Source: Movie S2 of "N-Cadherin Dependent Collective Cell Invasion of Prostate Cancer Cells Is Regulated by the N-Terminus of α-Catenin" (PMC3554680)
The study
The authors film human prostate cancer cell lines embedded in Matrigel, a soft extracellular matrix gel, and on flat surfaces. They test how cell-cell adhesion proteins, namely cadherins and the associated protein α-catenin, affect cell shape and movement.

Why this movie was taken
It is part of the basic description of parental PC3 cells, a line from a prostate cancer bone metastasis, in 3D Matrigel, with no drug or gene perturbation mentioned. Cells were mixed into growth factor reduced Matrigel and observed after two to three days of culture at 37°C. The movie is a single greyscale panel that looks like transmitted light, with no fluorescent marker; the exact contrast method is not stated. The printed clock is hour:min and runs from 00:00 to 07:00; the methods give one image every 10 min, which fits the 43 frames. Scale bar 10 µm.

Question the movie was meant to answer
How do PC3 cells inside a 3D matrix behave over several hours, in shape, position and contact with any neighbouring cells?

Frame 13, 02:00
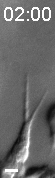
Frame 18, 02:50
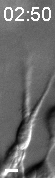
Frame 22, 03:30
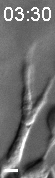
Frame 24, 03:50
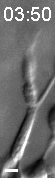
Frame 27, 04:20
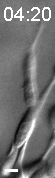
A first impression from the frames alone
The interface stays mostly closed while the leader's rear runs forward tens of micrometres. Seen: between 02:30 and 03:50 the leader's rear travels from the base to the fork, and the material behind it advances with it at nearly the same pace. A small triangular notch rides along with the boundary, but one flank stays continuous and no clear gap opens. The notch keeps a similar form over several frames instead of tearing open. Known: PC3 cells are often described as low in or lacking α-catenin, so a strong cadherin-actin link would not be expected by default. Inference: residual or alternative cell-cell linkage may carry load between the cells, making this chain movement and not chance single-cell traffic. A follower filling the same track at the same speed could look similar.

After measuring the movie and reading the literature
Follower cell keeps touching its fast leader
In one filmed strand of prostate cancer cells, the rear of the leading cell ran forward about 40 micrometres in 80 minutes and the front of the next cell stayed against it with no visible gap; whether the two were pulling on each other was not tested.

The tests that would decide the mechanism, labelling the two membranes, cutting the contact, or filming it after N-cadherin loss, cannot be run on this movie. What follows is a description of one event.

A PC3 cell at the head of a strand pulls its rear forward through Matrigel and the next cell follows. In one boundary of one strand, followed in 9 of 9 frames, the leader's rear travels about 40 um in 80 minutes, roughly 31 um/h, faster in the second half. It is a single clean line in the kymograph. In none of the nine frames does bare medium cross the strand, as it plainly does in Movie S3 after calcium removal. A cleft under about a micrometre would be missed. A small notch rides behind the boundary until frame 22 but changes shape on the way.

The first reader also said the material behind keeps nearly the same pace. The front edge does. The body is undecided: 12 of 15 texture windows read 2.7 um or less per step while the boundary moved 3.1-7.6, and 3 read more. I tested the method on synthetic frames. When some texture stayed still, truly moving material was read as slow in 12-20 of 40 trials, and ahead of the boundary, clear of its edge, only 4 of 7 windows matched the known motion. I therefore no longer claim that the follower stretches before it moves.

The next boundary in the same strand is slower, about 20 um/h, with dark slots beside it in frames 27-29. So the tight appearance is one of two boundaries followed. None of the five other movies opened gives a clean repeat.

Does adhesion hold the cells together? The paper's own data favour it: EDTA separates a chain, N-cadherin lines contacts, and partial knockdown loosens clusters and halves speed. Against a simple reading, knockdown cells still aggregate in suspension, and EDTA may also loosen the cells' hold on matrix. A follower pulled by its leader and one crawling up the same tunnel would look alike here.

The source paper already concludes that PC3 cells, lacking alpha-catenin, need weak residual adhesion to move collectively. Its six main figures were viewed; Fig 1C shows this movie hourly and none tracks a boundary. A neural crest model also favours maintained contact over an open path alone. What remains new is a speed and a closed appearance for one contact. I rate this an ordinary illustration of a published claim.

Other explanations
(1) Active following in the same matrix tunnel, no load across the contact: about 35%. For: a tunnel exists and the follower could extend its own front; a possible body lag fits this as well as pulling. Against: front speed changes with the leader's rear at every step, though a boundary shared by two touching cells must do so.
(2) Constriction or contour inside one cell: about 4%. For: no membrane label. Against: three successive boundaries in the kymograph, and a separate follower rear leaving the base from frame 24.
(3) Focus or display artefact: about 1%. Against: smooth run over nine frames with unmoving medium beside it; focus softens only near the fork.

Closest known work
Nearest: PMC3554680 (opened, source): same movie, same inference about weak N-cadherin adhesion without alpha-catenin. What is left as new: only the speed and closed appearance of one boundary.
PMC3367809 (opened, passages): neural crest chain model; leader-kept contact helps chains persist and an open path alone does not. Different cells, and a simulation.
PMC2913244 (opened, passages): N-cadherin contact polarises neural crest clusters; not single-file cancer cells.
PMC13117676 (opened, passages): leader-follower coupling in MDCK and MS-1 trains in microchannels; no gap measurement.
PMC12410839 (opened, passages): cancer cells breaking from strands in channels; stronger adhesion gives fewer, larger ruptures in simulation.
PMC8110786 (not opened, abstract only): tensile leader-follower junctions in endothelium.

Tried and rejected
Stretch-then-release as a main finding: withdrawn after the synthetic test and imperfect controls ahead of the boundary. My earlier statement that ahead windows matched in six of seven steps is replaced: 7 of 7 touching the edge, 4 of 7 clear of it. Later follower motion as a control: steps 24-25 read mostly 3.1-5.8 um, but steps 26-27 are mixed (1.2-6.9), and the second boundary's pick goes backwards once (19.6 to 17.7 um, frames 26-27), so it is weak.
Slot detector as a full gap test: rejected, it misses the small notch. Automatic S3 gap timing: rejected, it fires only from frame 17 although the gap is visible earlier. S3 rounding as proof of tension: rejected because of matrix effects of EDTA. S6-S8 as negative controls: rejected, no travelling chains. First run of a check stopped with an error at the last window; the synthetic part was rerun in a check.

